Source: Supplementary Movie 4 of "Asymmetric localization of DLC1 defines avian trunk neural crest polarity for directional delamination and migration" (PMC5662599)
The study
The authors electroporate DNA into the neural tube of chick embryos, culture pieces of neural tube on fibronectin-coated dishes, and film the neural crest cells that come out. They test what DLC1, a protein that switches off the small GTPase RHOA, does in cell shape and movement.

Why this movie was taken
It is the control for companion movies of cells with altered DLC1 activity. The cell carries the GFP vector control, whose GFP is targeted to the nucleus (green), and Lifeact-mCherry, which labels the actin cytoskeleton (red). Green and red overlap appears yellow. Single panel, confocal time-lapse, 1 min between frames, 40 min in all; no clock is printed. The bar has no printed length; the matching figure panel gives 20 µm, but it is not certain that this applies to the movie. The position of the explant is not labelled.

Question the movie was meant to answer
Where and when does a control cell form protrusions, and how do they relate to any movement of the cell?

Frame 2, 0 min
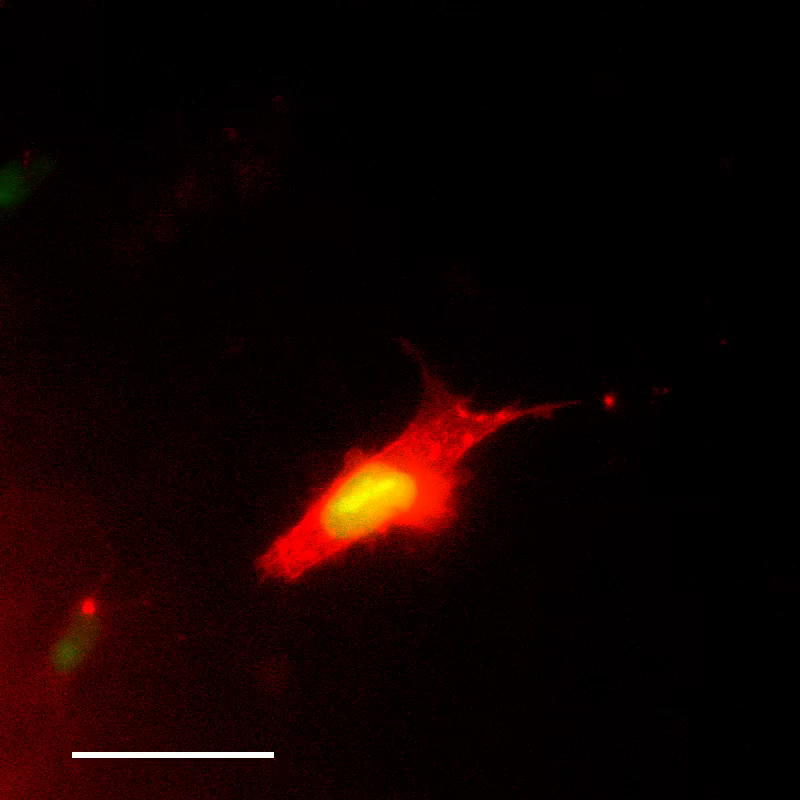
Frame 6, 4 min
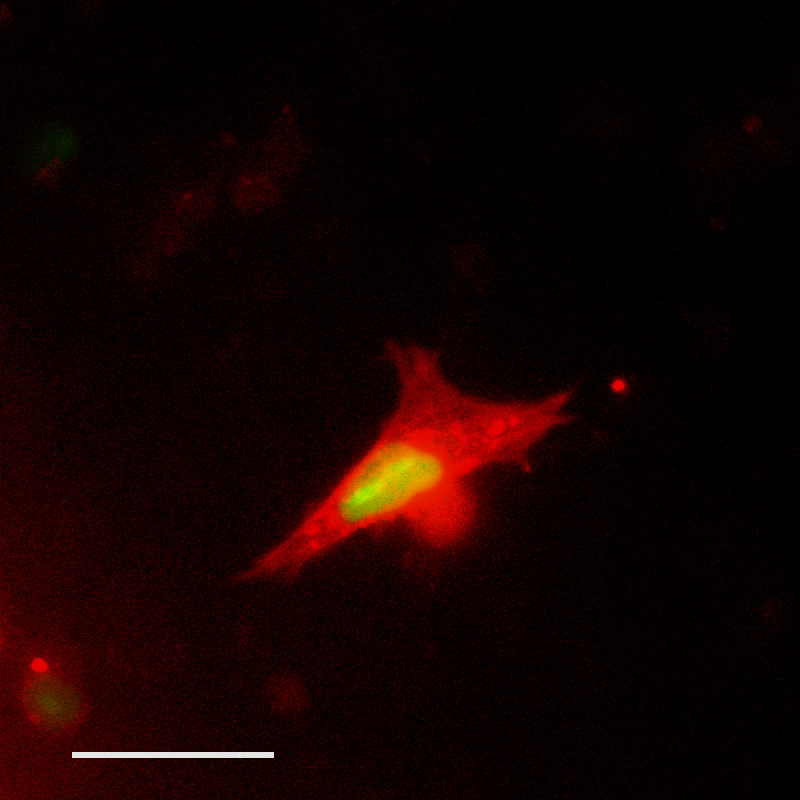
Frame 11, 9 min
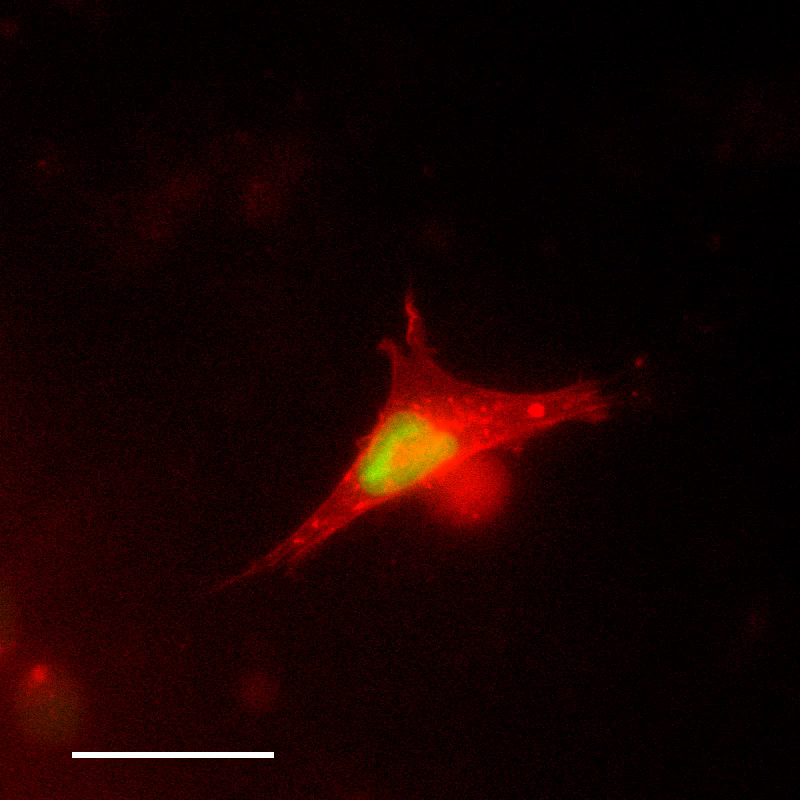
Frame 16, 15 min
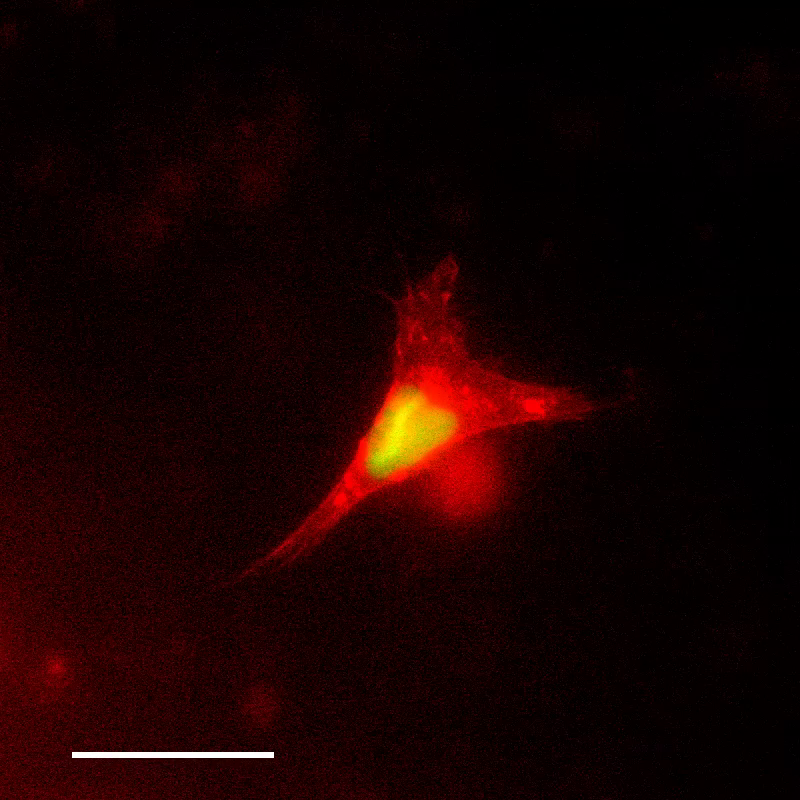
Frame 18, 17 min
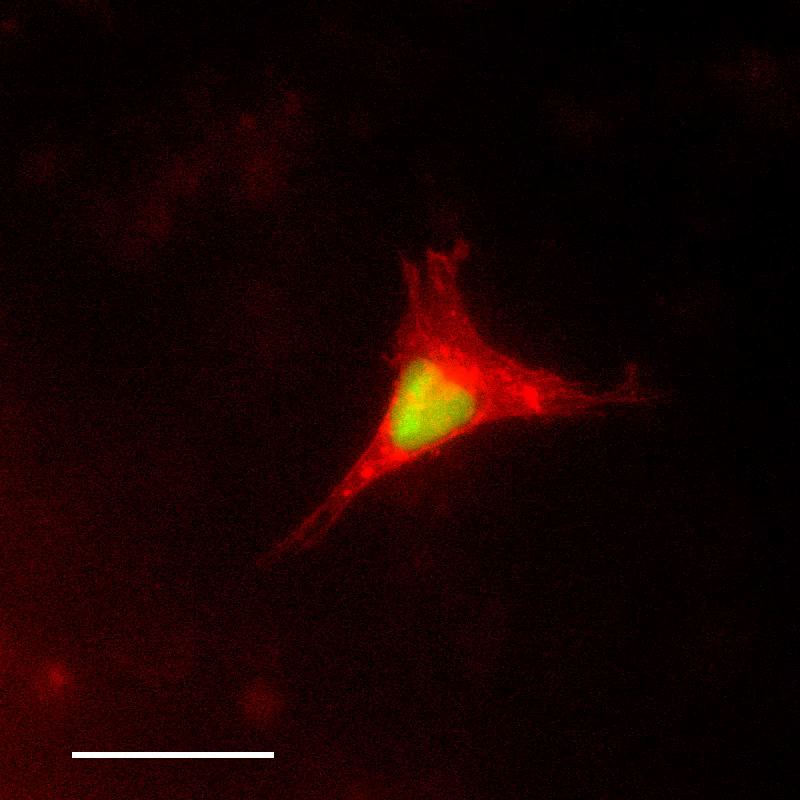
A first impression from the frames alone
An isolated bright Lifeact-positive dot lies ahead of the longer branch before the branch reaches it, near where the tip later stalls. Frames: at 0-4 min a compact bright dot sits beyond the branch tip, almost still and roughly in line with the branch, with one or more fainter dots farther out at 0-1 min. The tip reaches it at about 5 min. A dot then stays at or just beyond the tip for several minutes and dims, and the tip later keeps near this region. The notes do not mention it. Inference: the dots may be swellings on a filopodium or old retraction fibre too thin to see, which the branch follows and anchors on. They could also be labelled debris or a migrasome-like vesicle on the fibronectin that the cell happens to meet.

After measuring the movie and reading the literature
Cell branch meets a bright speck, then passes
In one filmed neural crest cell, a bright speck about a thousandth of a millimetre wide lies ahead of a growing branch, is reached by it at about 5 minutes, is next seen further out, then dims and rests beside the branch, whose outermost tip goes beyond the place where the speck first lay.

First, what could not be tested: the identity of the speck, whether the cell moved it, and whether it matters to the branch. There is no membrane marker and only 1 encounter, in 1 cell; 0 of 2 other Lifeact movies show one, and the control FRET movie is masked.

The control cell's right-hand branch grows away from the explant. A bright red speck lies ahead of it in all 5 frames before contact, as the first reader said. It is about 1 µm across if the bar is 20 µm, carries almost no green, and moves no more than debris. Fainter specks lie beyond. The branch reaches it at 5 min.

After contact the account changes. A single bright spot is seen about 50 px further out at 6 min, then 32 px away from there, and by 8 min beside the branch; nearby debris did not jump with it. Only one bright spot exists in each of 8 frames, which favours one particle, although a faint speck lay close to the 6 min position. Its resting place was empty in 7 of 7 earlier frames and occupied in all later ones; six control sites stay dark. Filaments from the branch reach it in frames 11-12, and a small spur joins them at times later. Its light falls below all earlier values at 8 min, but those values already varied 2-fold, so a sudden loss is not certain.

Does the branch follow a hidden fibre to it? No line was found in 5 of 5 frames by a test that finds weak injected lines and later filaments, but a bare membrane tether would be missed. Does the dot mark where the tip stalls? The outer tip lies past the first dot position in 25 of 25 late frames. The thicker lamella, however, averages close to it. So nearness is real, but marking or anchoring is not shown.

The paper's text, reviews and Fig. 4a do not discuss the speck, though Fig. 4a shows it; the supplementary figures were not available. Chick cranial crest is known to leave and take up migrasomes of this size on fibronectin (PMC9270958). The most likely reading is a held particle, debris or migrasome-like, met by one branch and left beside it. Many branches, a membrane label and faster imaging would decide.

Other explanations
1. Swelling on a filopodium or old retraction fibre that the branch follows (about 20%). FOR: near-axial position, held in place, distal specks at x 638-665, the region the outer tip later occupies. AGAINST: no line in 5 of 5 frames by a test that finds a 5-count injected line. Not excluded for an actin-free tether.

2. Late faint spot is a new adhesion or filopodial tip, and the bright particle left or was taken up (about 15%). FOR: fall in flux at frame 10 and a spur to the branch in frames 18, 34 and 38-40. AGAINST: the bright dot is already about 7 px from the parking spot in frame 9.

3. The dot marks or causes the stalling point (about 5%). FOR: the thicker lamella averages x 619, close to the dot. AGAINST: outer tip past the first position in 25 of 25 late frames; the parking spot was empty before the branch came.

4. Swap of two particles at frame 8. FOR: faint speck at (654,389) in frame 7. AGAINST: only one bright spot in 8 of 8 frames and none left at the old place. About 10%; it overlaps the particle reading.

5. Within the particle reading, migrasome against dead-cell fragment cannot be told apart: size fits migrasomes, but fits fragments too.

6. Artefact for the dot itself: under 3%. Drift does not explain the jump. Display level and background vary and frame 3 has compression blocks.

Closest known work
Nearest, opened: PMC9270958. Chick cranial crest on fibronectin deposits exosomes and migrasomes; labelled puncta average 0.92 +/- 0.33 µm, retraction fibres bear round puncta, and cells are filmed taking up a nearby migrasome. It says it was unclear whether crest cells navigate towards deposits. Same: species, cell family, substrate, size, cell meeting an extracellular particle. Left as new: a trunk cell, Lifeact-labelled particle, large displacement after contact and a spot left beside the branch, in 1 event without markers.

Not opened, search abstracts only: PMC6689027 (filopodia under pulling by fibronectin-coated beads; imposed bead, myosin X), PMC10585809 (macrophage filopodial tip vesicles), PMC12803517 (exosomes induce filopodia).

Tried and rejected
- Thread before contact: not found in 5 of 5 frames, positive controls found; the ring test gave no tip-directed excess either, but frame 5 had a weak one (z 2.5 at 250 degrees) near that direction.
- Drift as cause of the jump: references 5 px or less at that step, though up to 21-22 px in the two steps before, so debris is an imperfect reference. The registration patch containing the fixed bar was discarded.
- Clean one-step loss of light: weakened, since earlier flux already varied 2-fold.
- Tip stalls at the dot: depends on threshold; the first tip measure gave only one threshold.
- Parked spot as branch-edge artefact: rejected by six control sites.
- Speck density as a chance test: counts inflated by noise and bars, and only 2 bright specks in the field, so not usable.
- The "upblob" track was captured by the cell and not used.

